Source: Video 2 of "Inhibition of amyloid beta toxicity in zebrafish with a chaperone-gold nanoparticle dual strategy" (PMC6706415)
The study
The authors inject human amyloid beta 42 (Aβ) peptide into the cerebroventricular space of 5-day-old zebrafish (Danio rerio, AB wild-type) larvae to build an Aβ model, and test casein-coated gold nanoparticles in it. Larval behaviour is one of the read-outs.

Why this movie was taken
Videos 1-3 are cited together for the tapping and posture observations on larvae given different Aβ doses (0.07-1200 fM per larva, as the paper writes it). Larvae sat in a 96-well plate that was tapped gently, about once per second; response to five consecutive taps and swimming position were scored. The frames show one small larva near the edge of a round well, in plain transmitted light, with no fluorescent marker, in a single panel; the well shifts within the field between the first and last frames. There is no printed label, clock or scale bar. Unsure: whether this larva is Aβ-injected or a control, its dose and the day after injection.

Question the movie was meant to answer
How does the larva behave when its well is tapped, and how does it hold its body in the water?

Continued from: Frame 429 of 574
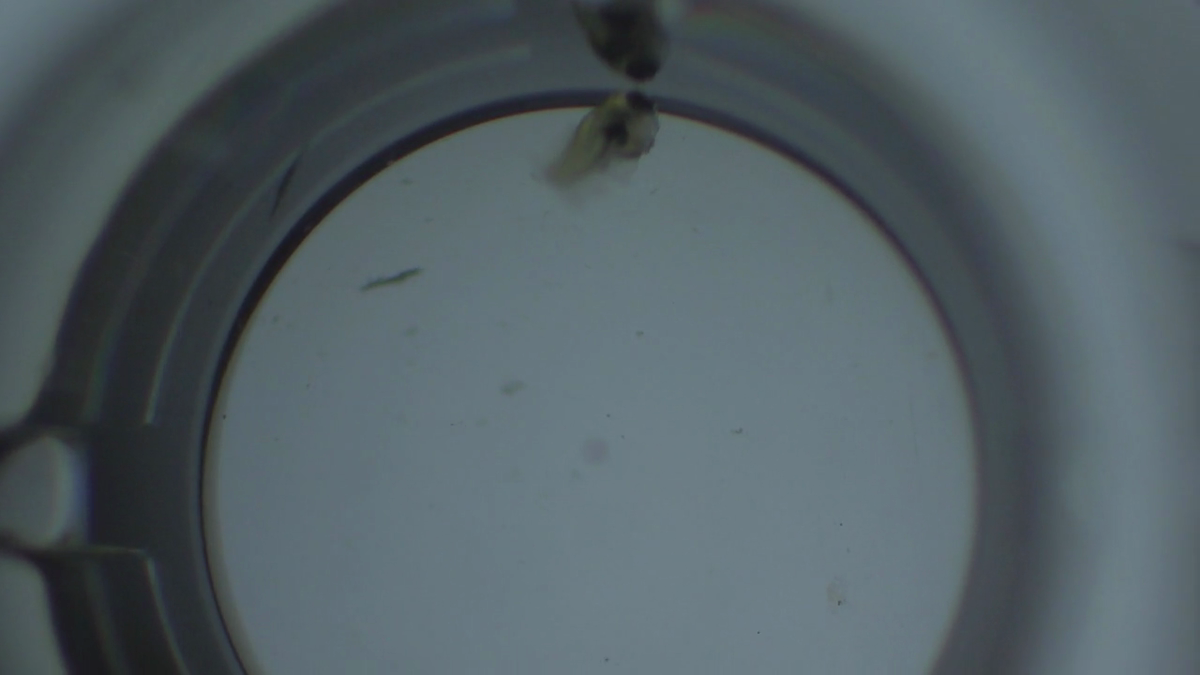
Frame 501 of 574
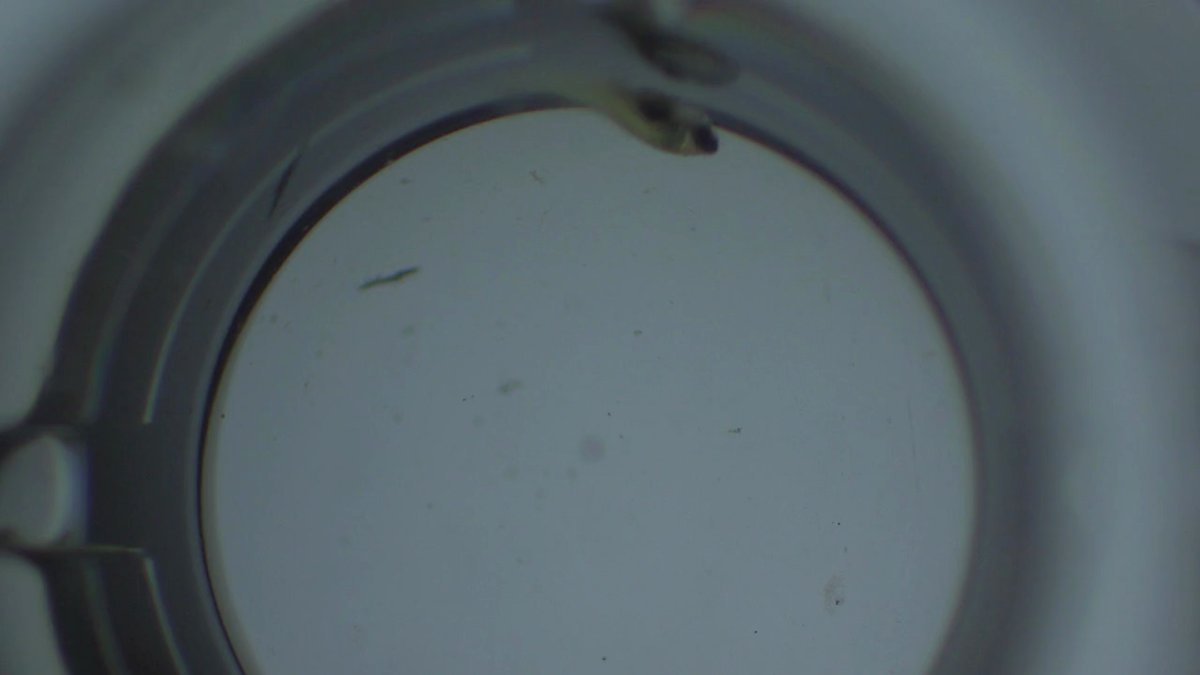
The larva topples slowly until its belly faces us, then breaks out of this with a short swim bout. Up to frame 489 the blurred tail sweeps steadily from the open water to the rim and the visible body lengthens again, while the head hardly leaves the wall. The pigmented back turns out of view by about frame 475 and the pale underside takes its place, so the larva rolls from side-on to roughly belly-up if the camera is above. This repeats the roll seen before frame 73. Its smoothness suggests passive torque around a head propped on the wall or floor, perhaps with fin strokes too fine to see, and vestibular righting is absent meanwhile.

The bout starts between frames 499 and 500: the head jumps round to point away from the wall while the trunk smears, and by frame 501 the trunk is gently curved with its tail swung over the rim. The well is still, so muscle driven by vestibular or spontaneous hindbrain activity is likelier than a tap response. The larva is now side-on, with one dark eye near the snout and the swim bladder beside the trunk, so it has rolled part of the way back but is not yet upright. No escape visibly followed the earlier slide, which does not implicate Aβ.

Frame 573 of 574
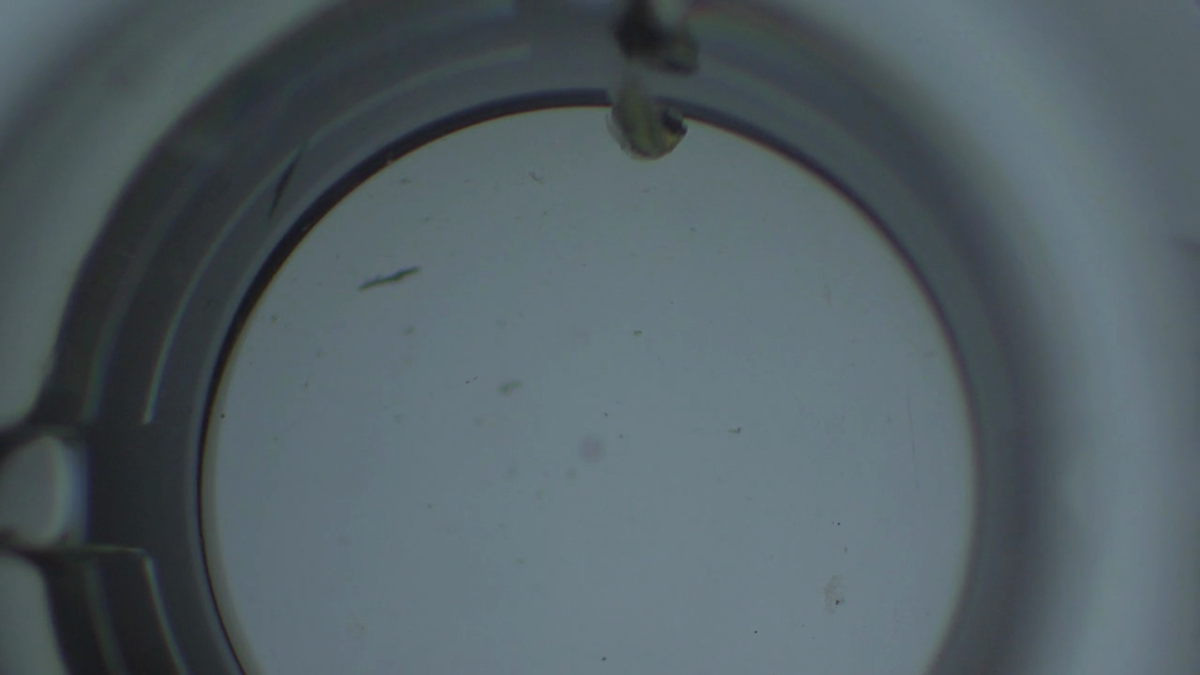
The larva completes its righting and then loses it, ending the movie tipped steeply again with its head by the wall. Between frames 502 and 503 the body rolls within a single frame from side-on to back-up: the pigmented head top shows between both eyes, a pectoral fin spreads, and the tail straightens. The side-on posture at frame 501 was therefore one stage of a bout that brought the larva from belly-up to nearly upright in about four frames. The well stays still, so vestibular drive, or a spontaneous bout that it steered, probably did this. The tail is still blurred, so some pitch remained.

A slow phase follows with no further bout. The trunk shortens, its blurred rear swings round toward the rim, one eye passes out of view as a slight roll grows, and the trunk comes to overlap the head. This repeats the near-vertical tilt seen around frame 331 and again fits a head-down body, if the camera is above. Passive torque, with the wall or floor as a prop, probably drives it, and vestibular righting stays absent or too weak to stop it.

No tap response is tested here. Over the movie, this larva can escape vigorously and right itself in single bouts, but it holds that posture only briefly; without its treatment known, that cannot be attributed to Aβ.

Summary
A larva escapes when inner-ear hair cells drive hindbrain neurons, including Mauthner cells, that contract one flank. It keeps level when vestibular circuits use trunk and fins to correct tilt. The movie shows no clock, so times are frame numbers.

This larva began at the wall, rolled partly belly toward us. It turned in one sudden movement while the well was still (11), then rolled slowly until its belly faced us (73-104). A probable tap at 105 was followed by strong bending, turning and tail strokes that brought it roughly upright by 110. A slide of the plate (117-131) evoked no visible escape. The larva then pitched steeply at rest until a short bout levelled it (165-169). It tilted again, ignored gentle displacements (239, 259), stood near vertical by 331 and toppled over by 381. Another probable tap launched vigorous swimming (382-386). It was tilted again by 390, made a brief tail stroke that did not level it (402-404), and rolled belly toward us by about 475. A bout at 500-503 turned it back-up, and it then pitched to near vertical beside the wall by 573. Passive torque between intermittent bouts probably explains most of the tilting.

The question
The movie answers this partly. The larva can respond to tapping with fast, forceful escapes: frames 105-110 and 382-386 are the best evidence. Weaker or uncertain stimuli at 49, 125, 239, 259, 417-421 and 429 evoked no visible escape, but taps are not marked, so a five-tap score cannot be given. At least three bouts (11, 402-404, 500-503), and the one at 166-169, came with the well still and are probably spontaneous or tilt-driven.

Posture is answered better. The larva is nearly upright only briefly, after bouts (110-123, 169, 503). Otherwise it tips steeply for long periods (165, 331-381, 390-429, 573) or lies with its belly toward us (73-104, about 475-499), often with its head at the wall. In the two companion tapping movies, larvae keep their backs toward the viewer, so the camera is probably above and a belly-on view means upside down. The steep tilts are then most likely head-down, because the blurred trunk hides the pigmented head top. Without its dose, treatment or an identified control, the movie cannot link this behaviour to Aβ.

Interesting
First, motor output outlasts balance: the larva escapes vigorously and can go from belly-up to back-up within a few frames (104-110, 499-503), yet drifts away again each time it rests. Righting during bouts works, while holding posture between them seems to fail. Normal larvae also drift nose-down between bouts (PMC12667949) and are probably unstable in roll (PMC10006170), so the unusual part may be how rarely this one corrects. I am moderately sure of the contrast, but not of its cause. Measuring eye and trunk responses to controlled tilts, alongside calcium imaging of vestibular neurons, would test it.

Second, correction seems inconsistent: bouts right the larva at 169 and 503, a stroke at 402-404 does not, and steeper tilt at 331-381 brings none until a tap. The bout threshold may vary, or contact with the floor or wall may alter it. Confidence is low with so few bouts. Side-view filming of many bouts in deeper water, away from walls, would help.

Third, the probable swim bladder often lies off the midline (123, 239). Roll could explain this, but abnormal inflation could cause tilting without any neural defect: in other larvae, deflating the bladder prevents recovery from roll (PMC10006170). Its dark look is not itself abnormal, since the bladder is also dark in a companion larva that swims level. Confidence is low. Side-view measurement of bladder volume, comparing dosed and vehicle-injected siblings, would separate these.

